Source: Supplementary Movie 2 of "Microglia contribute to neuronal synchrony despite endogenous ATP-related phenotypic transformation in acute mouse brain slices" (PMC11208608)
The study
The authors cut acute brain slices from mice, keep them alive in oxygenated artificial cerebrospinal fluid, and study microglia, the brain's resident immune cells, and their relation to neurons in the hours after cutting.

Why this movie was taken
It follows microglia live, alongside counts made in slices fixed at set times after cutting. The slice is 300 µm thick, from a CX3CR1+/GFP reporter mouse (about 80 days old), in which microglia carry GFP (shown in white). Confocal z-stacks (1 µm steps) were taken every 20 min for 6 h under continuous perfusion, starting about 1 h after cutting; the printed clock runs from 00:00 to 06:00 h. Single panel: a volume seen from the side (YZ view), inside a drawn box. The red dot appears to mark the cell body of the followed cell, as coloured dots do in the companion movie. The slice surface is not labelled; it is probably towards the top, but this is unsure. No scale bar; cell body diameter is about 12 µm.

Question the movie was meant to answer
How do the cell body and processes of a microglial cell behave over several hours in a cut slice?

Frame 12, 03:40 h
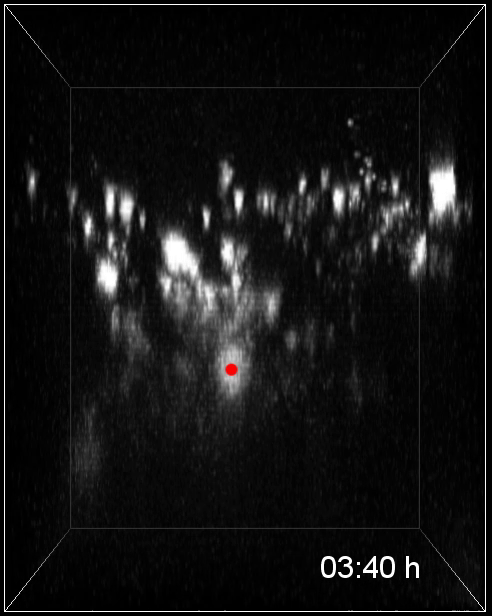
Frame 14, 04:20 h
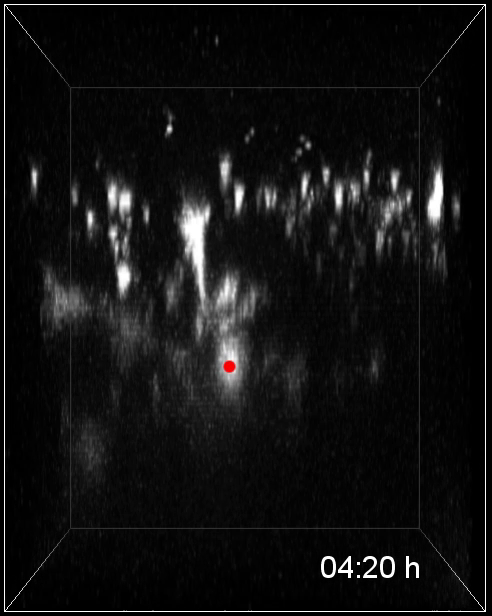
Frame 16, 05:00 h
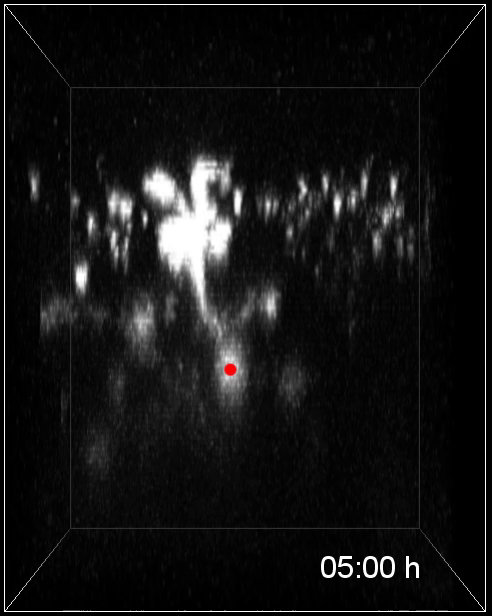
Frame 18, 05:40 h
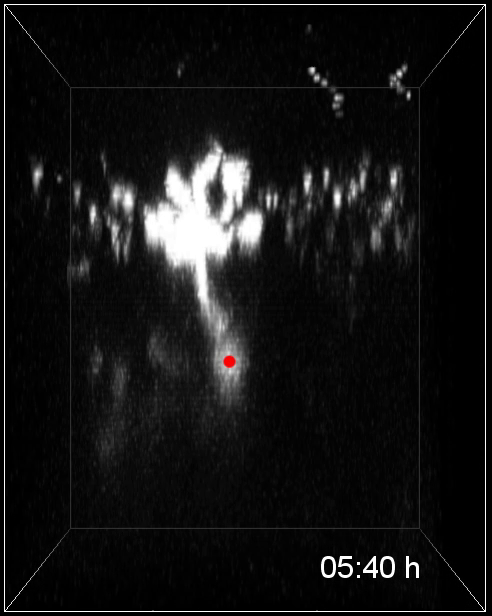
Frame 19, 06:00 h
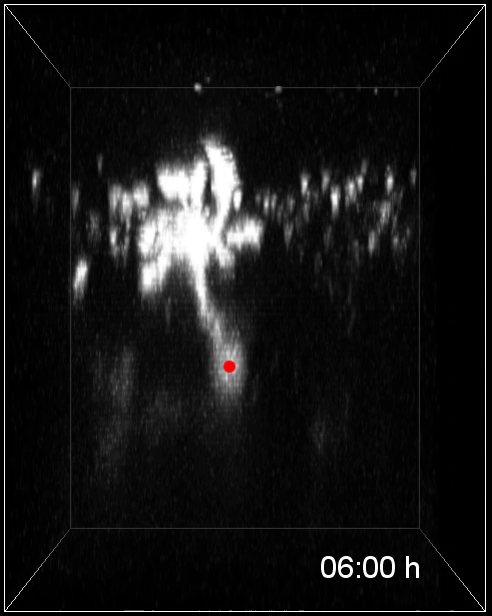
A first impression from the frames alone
GFP at the arm's end grows several-fold in about 80 min without an obvious matching loss from the soma or arbor. Seen: from 04:20 to 05:40 the saturated area of the end grows from a narrow club to a multi-lobed mass far larger than the soma, while the soma stays about as visible as before. Neighbouring shallow spots at the same depth stay similar or dim, so a general gain in display or laser brightness is unlikely. At 00:00 this cell's end lay at a similar depth and was also bright, yet much smaller, so depth dimming alone does not explain the difference between the two shallow ends. Inference: a second cell joined, membrane and cytoplasm arrived from arms outside this projection, a thin sheet spread out, or GFP content rose. Saturation prevents a real mass balance here.

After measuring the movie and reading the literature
Bright arm tip grows; deeper arms vanish later
In one microglial cell of a cut brain slice, an arm tip near the surface becomes larger and brighter and the deeper arms then fade, so the apparent excess of fluorescence may be mostly a depth and display effect, although the first hour of growth is not fully accounted for.

What could not be tested comes first: these are clipped, projected pictures of one cell, without a nuclear label or vertical scale. True GFP cannot be summed, and depth dimming was not measured independently.

The first reader saw an arm end swell near the slice surface with no matching loss elsewhere. The swelling is there. The connected bright end grows from 857 to 6252 pixels between 04:20 and 05:40, and displayed signal rises at least 2.5-fold. Neighbouring shallow spots fall slightly, so the display was not turned up. The soma stays similar.

The missing loss is half right. From 04:20 to 05:20 the end more than doubles while the side arms barely change. By 05:40 the left arms have lost half their signal and the right arms are gone (visible). So the arbor does lose signal, but mostly late.

Could a small loss in dim, deep arms pay for a large gain in the bright layer? The movie holds a reverse case: in frames 2 to 5 an earlier shallow arm withdraws and signal seems to be destroyed. I set one depth weight on that withdrawal alone and applied it to the later growth. From 04:20 to 05:40 the total becomes x0.95-1.07, against x1.49-1.88 unweighted, in 12 of 12 settings. From 04:20 to 05:20 it stays 10-23% high in 12 of 12. The test is weak, because such weights favour the stable deep signal and clipping hides part of the gain.

The companion movies help only in part. In Movie 1, 1 of 1 cells brightens as its arms reach the surface, but its deep signal does not fall, and a static strip also brightens, so imaging conditions may have changed. Its soma triples in brightness while rising about 6 µm, too steeply for depth alone. In Movie 3, 2 of 6 cells brighten clearly.

The paper already describes this cell as nearly stationary with strong process redistribution, and plots process signal moving to the top layer in fixed slices. It gives no GFP balance for single cells. Similar retraction without soma change is reported in PMC11604457.

My reading, at about 0.65, is ordinary redistribution of one cell's arms, exaggerated by depth and display. Hidden arms may contribute. A second cell or fusion is possible (0.1), but nothing seen points to it. An unclipped 3D stack with a nuclear label would decide.

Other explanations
(a) Material from arms outside the rendered volume or hidden in the projection: for, 14 -> 17 is unbalanced in 12 of 12 settings and a maximum projection does not sum overlaps; against, nothing direct. 0.4, may act together with the main explanation.
(b) Second cell joining or fusing: for, the end outgrows the soma and left-hand shallow material borders it by frame 19, and 14 -> 17 is unbalanced; against, lobes stay on one stalk from frame 14 and no incoming soma is seen, though no nuclear label exists; Movie 1's ends join one visible soma (1 of 1). 0.1.
(c) New GFP within 80 min: against, soma does not brighten. 0.03; untested.
(d) Engulfed autofluorescent debris: not excluded; the end is moving, lobed and continuous with the stalk. 0.05.
(e) Gain or laser change in Movie 2: against, shallow spots fall. 0.02.

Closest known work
Nearest: PMC11208608 (source, opened in passages): reports this cell's process redistribution and, in fixed slices, the population shift of process signal to the top. Left as new: only the timing in 1 cell (end grows 04:20-05:20, deep arms vanish by 05:40) and the unresolved GFP balance.
PMC11604457 (opened, passages): Cx3cr1-GFP slices lose processes and arbor area by 4-8 h without significant soma-area change; same retraction, no surface-directed end.
PMC10929239 (opened, passages): processes in Cx3cr1-GFP slices reach injected amyloid and form a lamellipodia structure; similar end spreading, but with an added target and no GFP balance.
PMC12782555 (opened, passages): processes extend, the soma moves along some while others retract; here the soma stays.
PMC13296839 (abstract opening only, not opened): membrane redistribution during microglial shape change in slices.

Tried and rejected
Gain drift in Movie 2: rejected by shallow spots. Raw total as constant: rejected in both directions. Independent attenuation length: not obtained (Movie 1's soma slope is confounded). Movie 1 as a replicate of the balance: failed, no deep loss. Stalk as depth ruler: clips above about row 280. Frame-pair balances disagree: required length runs from 33 to 115 px depending on pair and on an assumed 1-5x clipping factor. For 14 -> 17, rows 300-410 only, no tried length balances. Repeated frames: none. First run of the held-out fit returned nothing; rerun in a check.

